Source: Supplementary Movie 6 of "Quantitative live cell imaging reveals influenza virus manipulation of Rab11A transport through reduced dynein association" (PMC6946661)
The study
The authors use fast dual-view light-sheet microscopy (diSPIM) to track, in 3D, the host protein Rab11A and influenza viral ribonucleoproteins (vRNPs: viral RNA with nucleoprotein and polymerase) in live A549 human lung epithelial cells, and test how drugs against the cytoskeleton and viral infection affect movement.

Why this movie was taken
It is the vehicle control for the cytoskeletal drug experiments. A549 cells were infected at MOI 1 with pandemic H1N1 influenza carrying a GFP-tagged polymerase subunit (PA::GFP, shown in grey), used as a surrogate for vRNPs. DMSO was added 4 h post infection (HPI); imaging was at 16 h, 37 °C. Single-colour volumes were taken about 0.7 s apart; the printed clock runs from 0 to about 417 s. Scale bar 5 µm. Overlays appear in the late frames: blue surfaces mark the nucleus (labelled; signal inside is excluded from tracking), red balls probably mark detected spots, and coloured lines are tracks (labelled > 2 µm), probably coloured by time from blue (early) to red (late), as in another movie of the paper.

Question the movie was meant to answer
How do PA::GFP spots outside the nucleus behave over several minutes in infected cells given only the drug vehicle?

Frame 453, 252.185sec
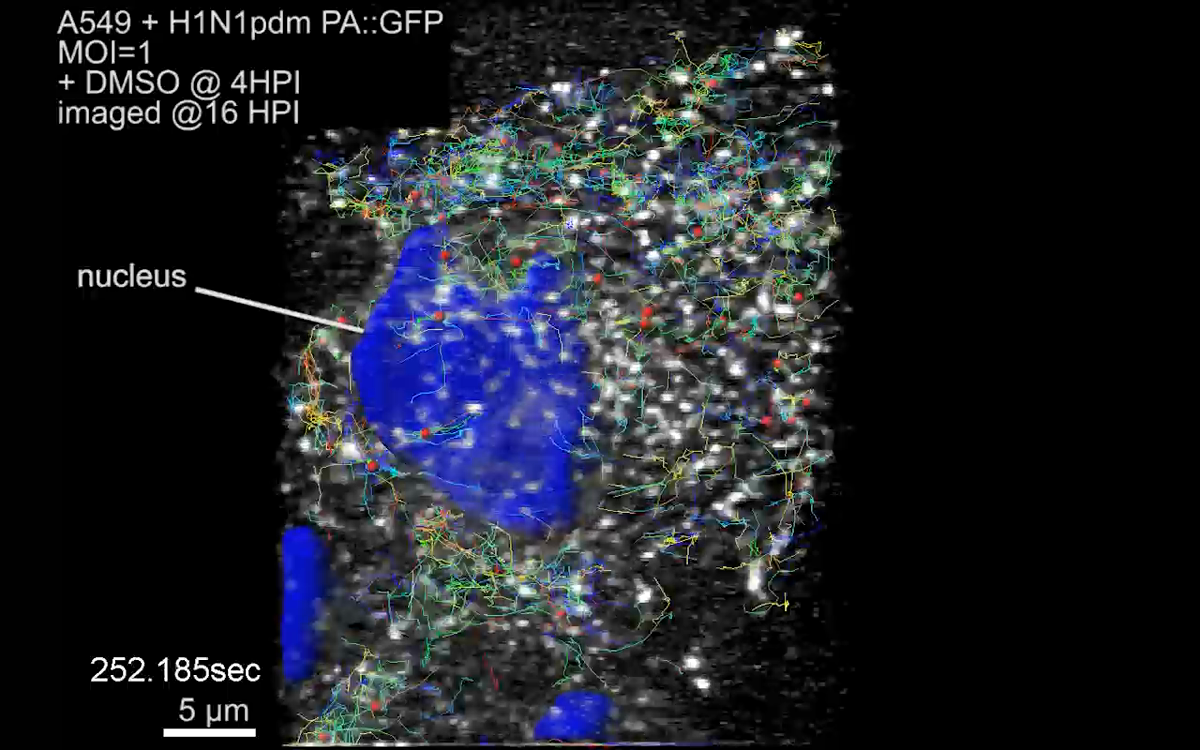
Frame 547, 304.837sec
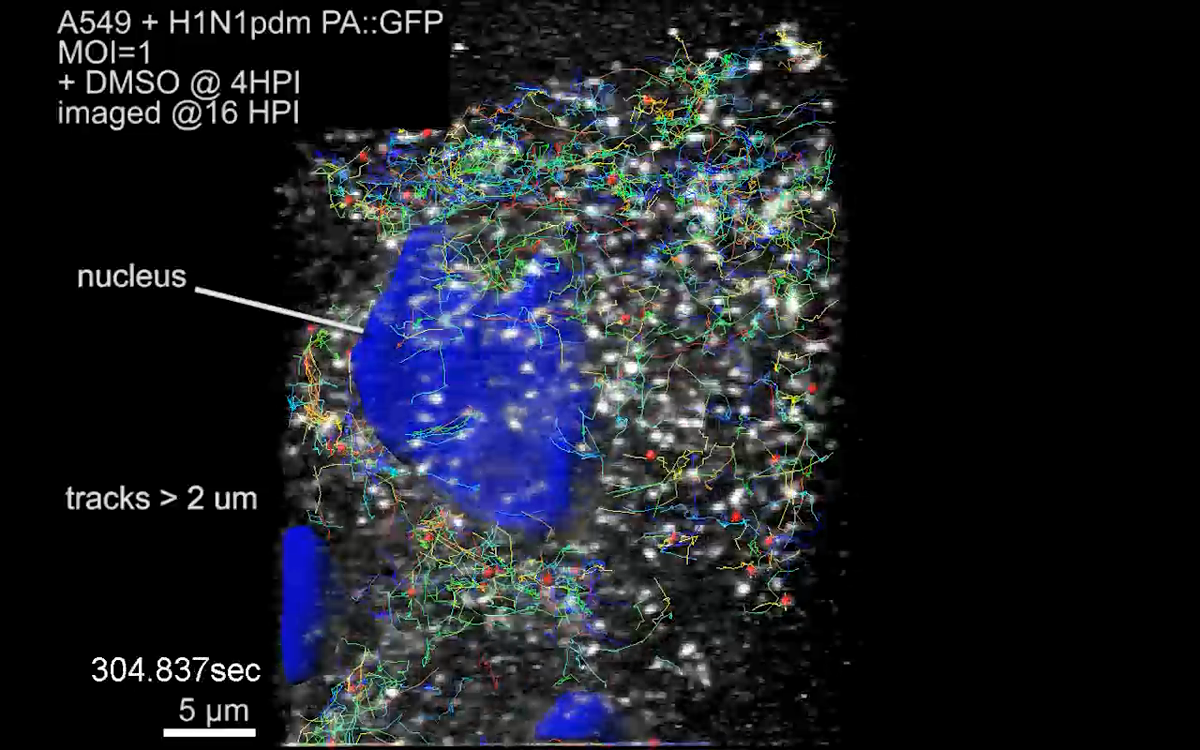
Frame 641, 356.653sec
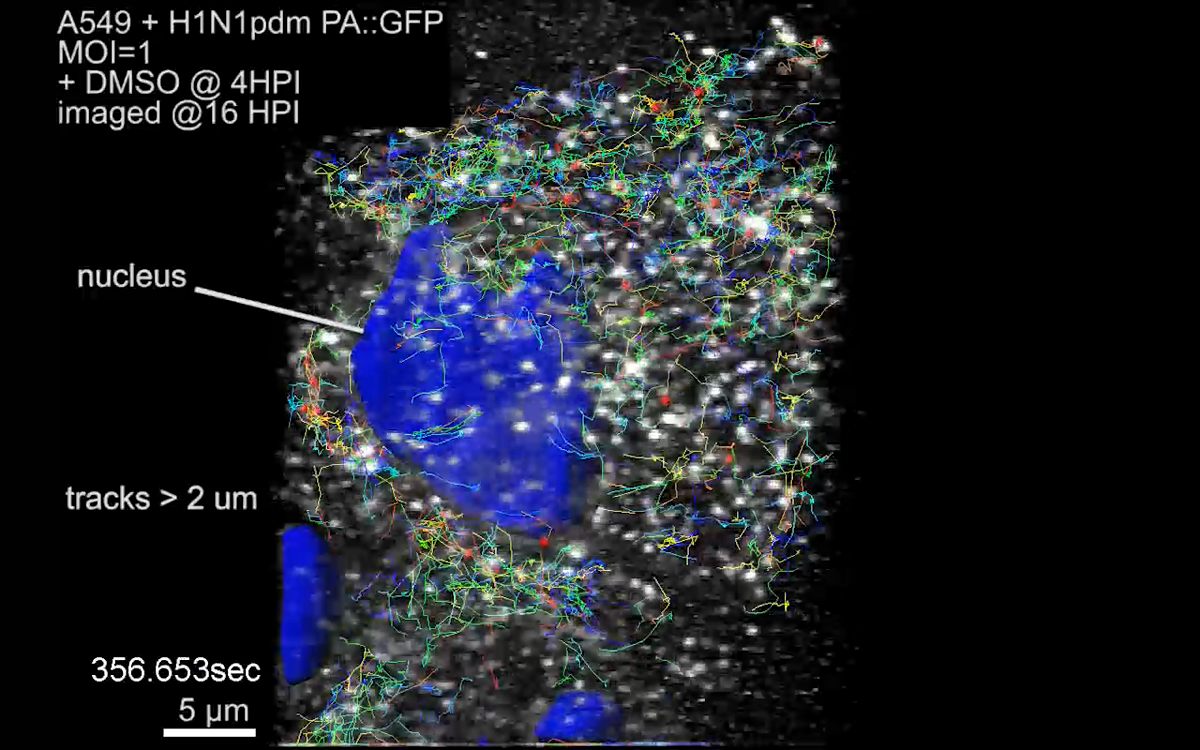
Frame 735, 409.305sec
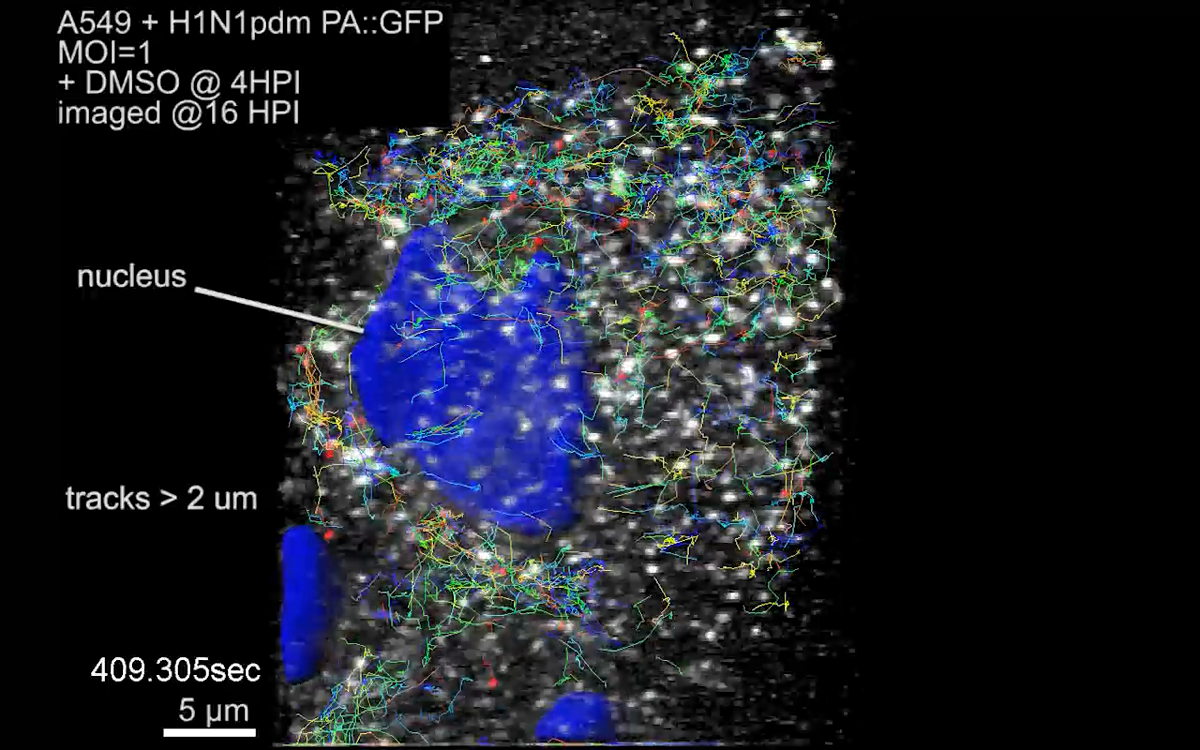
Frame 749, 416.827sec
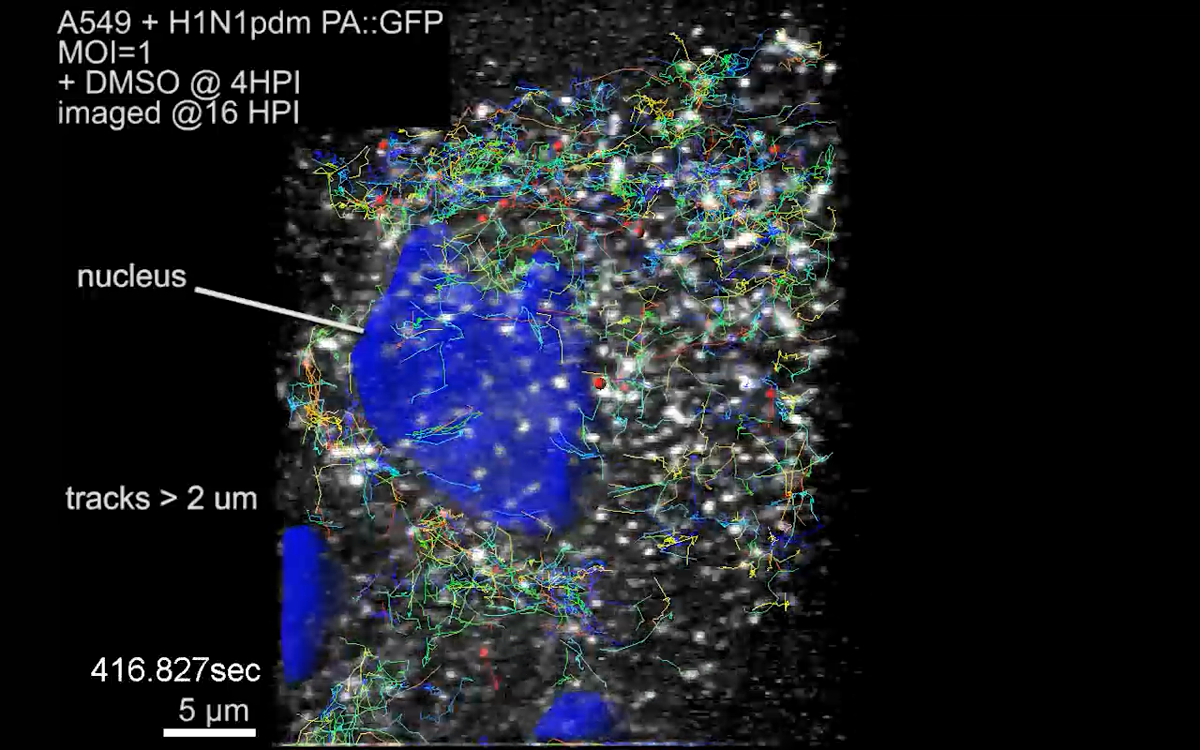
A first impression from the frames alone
Long vRNP paths concentrate where PA::GFP carriers are dimmer, and are scarce where they are bright and crowded. Seen: drawn tracks over 2 µm are densest in the upper periphery and beneath the nucleus. Just before the overlay (239-251 s) PA::GFP there looked dimmer than along the nuclear flank, which carries few tracks. The notes also measured about 70% position matching after 4.5 s beside the nucleus and about a third in the outer cytoplasm, independently of the tracking. Inference: mobility may fall as a carrier gains vRNPs. Lightly loaded carriers would keep moving, while heavily loaded or clustered ones would be tethered, leave microtubules or join viral inclusions. That would make segment clustering a brake on transport. The main alternative is that crowding breaks track links, but this cannot by itself explain the position-matching contrast. Local cell thickness could also set brightness.

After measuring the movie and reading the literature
Flu carriers held beside nucleus; brightness explains little
In one flu-infected control cell, fluorescent viral genome carriers stay put on one side of the nucleus and move more in the upper cytoplasm, and brightness explains very little of that difference, although in an actin-drug cell brighter spots did persist longer.

Influenza genome segments leave the nucleus as vRNPs and cross the cytoplasm, many on Rab11A endosomes. The first reader saw few long tracks beside the nucleus, judged carriers there brighter and more crowded, and proposed that gaining segments brakes transport.

The limits first. This is one DMSO cell seen in projection, so depth is untested. There is no marker for the ER, microtubules or inclusions, so cause is untested.

The difference in movement is real in this cell. Before any overlay, 59% of flank spots still had a match within 0.27 um after 4.5 s, against 29% in the upper cytoplasm, 41% below the nucleus and about 17% by chance. It held in 4 of 4 time blocks. Tiles where the pattern persists carry fewer tracks (rho -0.61). The outer right side is an exception, with few tracks but ordinary persistence. Drawn tracks are only those displaced more than 2 um.

The brightness half is not supported. Upper spots are slightly brighter above background than flank spots; only those below the nucleus are dimmer. With brightness and neighbour number matched, the contrast stays 0.61 against 0.30. Correcting for easier redetection of bright spots leaves little within regions and a small whole-cell effect, +0.03. The nocodazole cell shows none. The latrunculin cell does show one, +0.23, so a load effect is not excluded in other conditions. Segment number was not measured.

Crowding contributes. When I raised upper-region density to the flank value, true long tracks fell from 0.103 to 0.064 per um2. That is still five times the flank's 0.013, and steps stayed twice as long. Crowding therefore exaggerates the drawn contrast but does not account for it.

Position is the best remaining predictor, narrowly. To the right of the nucleus persistence falls with distance (rho -0.53). Over the whole cell the trend is weak. Near and far spots, matched, differ modestly in Movie 6 (0.46 vs 0.36), less in Movie 7 (0.49 vs 0.43), and not in Movie 8. So there is no general rule.

The paper shows these tracks but, in the passages and figures I read, does not divide vRNP motion by region or brightness (Figs 1, 4, 6, S5, S7, S8, S13). It reports that Rab11A with PA moves less than Rab11A alone. A restrained perinuclear endosome pool is known from uninfected cells, and influenza takes Rab11A endosomes off microtubules near the ER. What is left as new is a single-cell example. The 3D volumes of the ten DMSO cells would settle it.

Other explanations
1. Load brake (brighter means slower). As cause of the regional contrast here: about 10%. Against: corrected bright-minus-dim retention was +0.10, -0.02, +0.06, 0.00, +0.07, +0.11 in six regions; five 95% intervals include zero, the sixth touches it. Flank minus upper is about 0.3-0.35 on the same scale. For: whole-cell Movie 6 gives a small positive effect, +0.03 (CI 0.01 to 0.05), and Movie 8 (latrunculin) a clear one, +0.23 (0.19 to 0.27), with tile rho 0.84. Movie 8 spots are low contrast, so noise peaks among dim spots may remain, but a real brightness effect there is not excluded. Brightness is not calibrated to segment number.

2. Crowding breaks links. Real, but not sufficient here (about 10% as main cause; likely contributor to drawn tracks). A redone density test keeping whole tracks and counting only tracks made purely of original spots goes against my earlier version: raising upper density from 0.69 to 0.81 per um2, the flank value, cut pure >2 um tracks from 0.103 to 0.064 per um2, and more density removed nearly all. All >2 um tracks, mislinks included, stayed at 0.103-0.152. At flank density upper still has 5 times the flank's 0.013, and median step stays 0.224 vs 0.109 um. Crowding cannot explain the rematch contrast at matched neighbour number. The linker is 2D. Authors conceded density is a problem for tracking.

3. Depth or thickness in projection: about 30% as an important contributor, untested.

4. Filter: only displacement >2 um is drawn, so slow spots are left out by design.

5. Drift, saturation, overlay: excluded for the raw-frame contrast.

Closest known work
PMC4930482 (opened, passages) is nearest for the pattern: relatively immobile perinuclear cloud and dynamic peripheral vesicles, including recycling endosomes, restrained by ER-located RNF26. Same inner/outer contrast; not influenza. Left as new: only that PA::GFP spots in one infected cell show a one-sided version that survives brightness matching.
PMC10695400 (opened, passages) is nearest for infection: ATG9A takes Rab11a endosomes carrying vRNPs off microtubules near the ER; inclusion MSD rises on depletion (5.96 to 12.63). Not by region or brightness in passages read.
PMC6946661 (source, passages): Rab11A with PA slower than without.
PMC3946384 (opened, passages): many PA-GFP foci diffusive, about a quarter active; fusion raises intensity; fixed-cell segment number vs nuclear distance.
PMC6456594 (opened, passages): dynamic liquid vRNP inclusions near ER exit sites, moving with the ER.
PMC8316374 (search opening only): ER tethering reduces endolysosome motility and favours perinuclear position.

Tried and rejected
A check flank box lay outside the cell; discarded. Positions after frame 453 rejected (overlay). The first density test used faulty stripe thinning and counted mislinks; replaced by a check, which shows crowding does cost some true long tracks. The raw rise of matching with brightness was rejected as proof of a brake because one-frame redetection rises too. A general distance-from-nucleus rule was rejected. 'Brightness never matters' was also rejected: Movie 8 is positive and Movie 9 tiles have rho 0.46, though Movie 9 was not corrected for redetection.

